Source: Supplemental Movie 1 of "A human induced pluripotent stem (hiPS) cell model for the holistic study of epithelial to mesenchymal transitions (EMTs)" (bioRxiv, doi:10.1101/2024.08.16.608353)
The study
The authors grow human induced pluripotent stem cells (WTC-11 line) as flat 2D colonies or as 3D lumenoids, which are hollow spheres one cell layer thick with apical faces towards a central lumen and basal sides outwards. They induce EMT by activating the Wnt pathway with the GSK3β inhibitor CHIR99021, with dilute Matrigel in the medium, and film the cells live.

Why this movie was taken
It is a close-up of cells and basement membrane in a lumenoid after EMT induction, filmed faster than the main 30-minute dataset. Green is mEGFP-tagged histone H2B, marking nuclei. Magenta is a dye-conjugated human-specific anti-collagen IV antibody, marking basement membrane made by the cells themselves and not the mouse-derived Matrigel. Single panel, one XY slice near the middle, spinning-disk confocal, one image every 3 min. The printed clock is hours:minutes after EMT induction, from 29:57 to 30:15. Scale bar 10 µm. Some frames in the file are repeats.

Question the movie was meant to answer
How do individual nuclei and the basement membrane behave relative to each other at this stage after EMT induction, in position and in shape?

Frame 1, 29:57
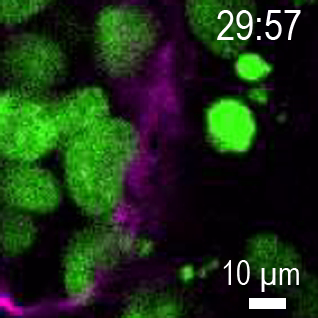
The system is an hiPS cell lumenoid, an epithelial shell whose cells normally face a central lumen apically and rest basally on a basement membrane they secrete. Its collagen IV network, tied to laminin and gripped through integrins, supports the cells and forms a barrier. CHIR99021 inhibits GSK3β, which stabilises β-catenin and drives the EMT programme; in other systems this loosens junctions and lets cells cross or remodel the membrane. The movie asks how nuclei and membrane move and deform relative to each other over 18 minutes. The printed bar makes nuclei about 22 µm wide, against roughly 10 µm in companion movies of the study, so sizes below are given in nuclear diameters.

About 30 hours after induction, many cells remain crowded on one side of the collagen IV, while several nuclei already lie beyond it, probably in cells that have left the epithelium, although one slice cannot show their route. The collagen IV is uneven: a sharp, intense stretch gives way to a broader, fainter band, which could be thinned, remodelled or cut obliquely. This band contains a small collagen-poor spot, close to a large nuclear profile, possibly overlapping nuclei, that lies against the sheet. Beyond it, smooth, very bright H2B bodies with small fragments nearby suggest condensed chromatin of dying cells; mitosis seems less likely. A still frame cannot yet show movement or force.

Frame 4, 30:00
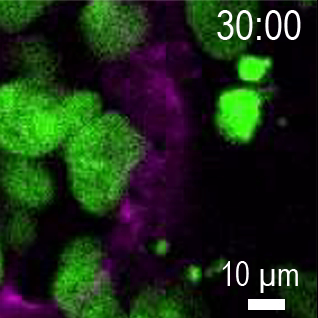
The basement membrane next to the large nucleus is changing, so this is a mechanically active wall rather than a fixed one. Above and below that nucleus the collagen IV band roughly doubles in width in places within three minutes and its peak signal falls, mainly because it spreads outward. A sheet bulging or tilting to lie more face-on would do this; thinning by stretch or a small depth change could add to it.

The nuclear bulge, the intense collagen patch below it, the collagen-poor spot and small fragments outside all shift outward by about a tenth of a nuclear diameter. The nucleus has therefore not yet moved into the membrane; sheet and bulge move together, either pushed by crowded cells or carried by movement of the surrounding gel. Nuclei farther back shift in a different direction by about 0.1–0.2 diameters, so this is not one uniform drift of the field. The collagen-poor spot persists in the band ahead of the bulge, and nothing crosses it.

Beyond the membrane, the larger condensed H2B body moves by about a fifth of a nuclear diameter and becomes tapered without splitting into two chromosome sets, which still favours a dying cell, perhaps pushed by unlabelled neighbours.

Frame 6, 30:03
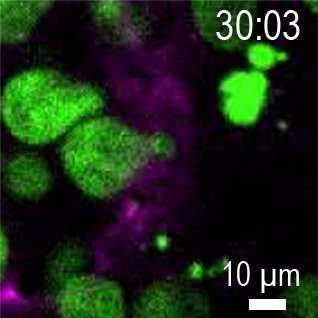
The nucleus against the basement membrane is now being drawn into a narrow passage: its blunt bulge has become a tapered neck ending in a small bulb, reaching about a third of a nuclear diameter farther into the collagen IV band in three minutes while the main body stays rounded behind. The neck is only about a fifth to a quarter of a nuclear diameter wide. The taper strengthens the case for real deformation over chance overlap. The bulb occupies the collagen-poor spot visible there at 30:00, suggesting the cell is using an existing pore, perhaps pulled by actomyosin at an unlabelled leading edge or pushed from behind. Whether that pore was cut by proteases or forced open cannot be told, and the nucleus has not crossed.

The neighbouring profile also points toward the band, but that lobe was already present at 29:57 and 30:00, so it is more likely a second, overlapping nucleus than a new deformation. Other nuclei fade from or enter the slice, so some change may reflect movement in depth. The intense collagen IV patch moves far less than the nuclear tip, arguing against simple bulk drift.

Outside, the smaller condensed H2B body extends a fragment on a thin stalk, further supporting cell death.

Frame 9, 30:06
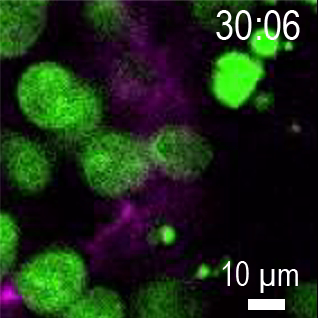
The nucleus is now passing through the basement membrane as an hourglass. The small bulb has expanded into a front lobe holding roughly a third of the H2B signal in this slice, and its tip advances about half a nuclear diameter, beyond the outer edge of the collagen IV band. The back edge follows by about a quarter of a diameter. The waist, about a third of a nuclear diameter wide, stays where the neck was, within the band, so an opening is probably squeezing the nucleus as its contents move through; it is wider than the neck at 30:03, so the opening may be yielding. Pressure from behind or a pull in front could drive this, but neither force is labelled. In cancer spheroids, protrusions beyond the membrane can pull cells through with myosin II (PMC10605924). H2B is dimmer in the front lobe, so chromatin may be spread thinner there, or the lobe may lie partly out of focus. A second nucleus cannot be excluded, though continuous growth from the bulb argues against it.

The neighbouring profile resolves into a round nucleus with a dimmer lobe beside it, probably two overlapping nuclei, and neither follows through. A faint nucleus appears within the upper part of the collagen IV band. The intense collagen patch shifts only slightly. Outside, the smaller condensed body has shed its fragment, and a dim fragment lies beside the larger one.

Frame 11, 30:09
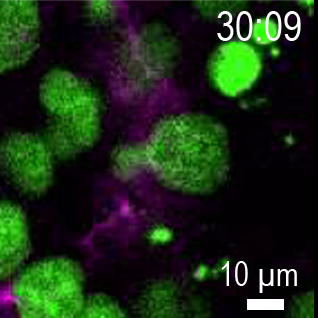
Most of the nucleus has now passed through the basement membrane. Its front lobe grows to about a full nuclear diameter and brightens, raising its share of the H2B signal in this slice from roughly a third to nearly nine tenths, while the rear lobe shrinks to a dim remnant. The two lobes' combined signal barely changes, so chromatin flow within one nucleus is much likelier than two nuclei. The rear edge moves about a third of a diameter but the tip only about a fifth, so the contents now mainly fill and round up the front. Rear actomyosin contraction could drive this, though release of squeezed chromatin and forward pull remain possible.

The waist stays within the collagen IV band and is about a quarter to a third of a nuclear diameter wide. The intense patch nearby hardly shifts, so the opening holds its shape well enough for the nucleus to do most of the deforming.

The neighbouring nuclear profile bends, its lower end extending beside the vacated space, perhaps as crowding eases; overlapping nuclei are more likely. The faint nucleus in the upper band is larger and brighter and now lies on both sides of a collagen IV line. It could be crossing too, or rising into focus over a tilted sheet; no waist is visible. The larger condensed body rounds up again without dividing.

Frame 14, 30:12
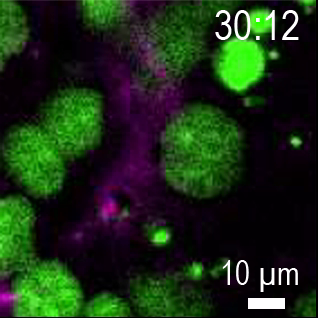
The nucleus has now cleared the basement membrane and returned to a smooth, near-round profile. Its rear lobe and waist are gone: the back edge advanced by more than half a nuclear diameter in three minutes, while the front moved only about a sixth. This fast rear release fits elastic recoil of the lamina and chromatin once the constriction lets go, as seen in tumour cells leaving narrow pores (PMC6627020), probably helped by rear contraction. Smooth, even H2B shows no obvious fragmentation, though small envelope ruptures would be missed. The cell body may still trail through the opening.

Faint collagen IV now spans the former waist, so the opening may have closed elastically, or sheet above or below this slice now shows. The intense patch below shifts back toward the epithelium by about a fifth of a nuclear diameter while small fragments just outside stay nearly still, so the sheet itself probably recoils as strain eases. A distinct round collagen-poor spot appears beside this patch.

The bent neighbour becomes a compact oval and does not follow. The nucleus at the upper band enlarges and brightens, and most of its signal now lies on the outer side of the collagen IV. A second crossing would explain this, but so would rising into focus or merging with another nucleus outside.

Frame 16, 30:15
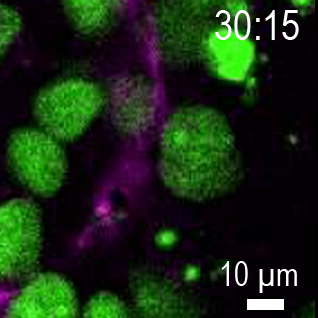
The escaped nucleus has stopped advancing and settled against the outer face of the basement membrane. Its size and outline change only slightly, so the recoil was essentially complete by 30:12. Its passage, from first bulb to full clearance, took between about 6 and 12 minutes given the three-minute sampling, with no lasting gross distortion.

The collagen IV changes more. Its broad upper haze becomes a thin, sharp line running down to the escaped nucleus, while the band across the former waist looks more continuous. Three minutes is short for new deposition, so the sheet has more likely swung edge-on as strain relaxed, or shifted in depth. The round collagen-poor spot remains beside the intense patch, which shifts a further tenth of a nuclear diameter toward the epithelium.

The nucleus at the upper band now lies wholly on the outer side of this sharp line, somewhat dimmer. Over three images its signal has gone from both sides of the collagen IV to outside only, which suggests a second exit; with no waist seen and depth changes possible, this is not proven. Another dim nucleus appears just behind the line, perhaps moving toward the membrane or rising into focus; it shows no neck. The condensed body becomes angular, with fragments at its edge, consistent with a dying cell.

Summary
The lumenoid is an epithelial shell lying on collagen IV basement membrane that its own cells secrete. GSK3β inhibition by CHIR99021 activates Wnt signalling and induces EMT, which in other systems loosens junctions and promotes migration across the membrane. About 30 hours after induction, one nucleus crosses from the epithelial side to the outside. At 29:57 it lies against a collagen IV band containing a small collagen-poor spot. By 30:00 the band has broadened and bulge and sheet shift outward together. By 30:03 a narrow neck and small bulb reach into the spot. At 30:06 the nucleus is an hourglass with a waist about a third of its final diameter; by 30:09 nearly nine tenths of its H2B signal in this slice is in front. At 30:12 it is clear and nearly round, and at 30:15 it rests outside without advancing further. The nearby collagen IV moves back toward the epithelium and the upper band sharpens, through relaxation or a shift in depth. Actomyosin pull or rear contraction probably supplied the force, but neither is labelled, nor is the cell body.

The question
The movie answers this clearly for one nucleus and partly for the membrane. The nucleus moves from the epithelial side to the outside in roughly 6–12 minutes, narrowing where it meets collagen IV (30:03), becoming two-lobed (30:06, 30:09) and rounding up (30:12, 30:15). During the squeeze the nucleus does most of the deforming. The membrane is not passive: it broadens and shifts outward before entry (30:00), changes little nearby as the nucleus goes through, then recoils and sharpens (30:12, 30:15). A second nucleus, at the upper band, goes from lying on both sides of the collagen IV (30:09) to outside only (30:15), a possible second exit without a visible waist. One slice cannot show the opening in full, separate membrane movement from focus change, or prove that the whole cell crossed. The printed bar gives nuclei about twice the size seen in companion movies, so micron sizes are uncertain; ratios are safer.

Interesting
First, a collagen-poor spot precedes the bulb (29:57, 30:00), and another lies beside the intense collagen patch at 30:12 and 30:15. Cells may use small, persistent pores rather than tearing the sheet. Confidence is moderate for the first and low for the second, which could be a different hole or debris. In cancer spheroids, blocking proteases limits growth of such perforations (PMC10605924); fast 3D imaging with laminin labelling and protease inhibitors would test this here.

Second, the nucleus rounds up within about three minutes of leaving the constriction, so it behaves elastically. Undifferentiated stem cells are reported to lack A-type lamins (PMC3344930), which could ease the squeeze, yet in tumour cells softening the nucleus, including by lamin A/C depletion, dampened the speed burst after a pore (PMC6627020). Low lamin A/C therefore does not simply explain the recoil; rear contraction may contribute. Confidence is high for the recovery, low for the cause. Lamin A overexpression, myosin inhibition and an NLS or cGAS reporter would test stiffness, force and envelope rupture.

Third, smooth, intense H2B bodies with fragments lie outside the membrane, so some cells may die after leaving the epithelium or be expelled while dying. Death is likely; its link to exit is uncertain. A caspase reporter with lineage tracking would separate these.

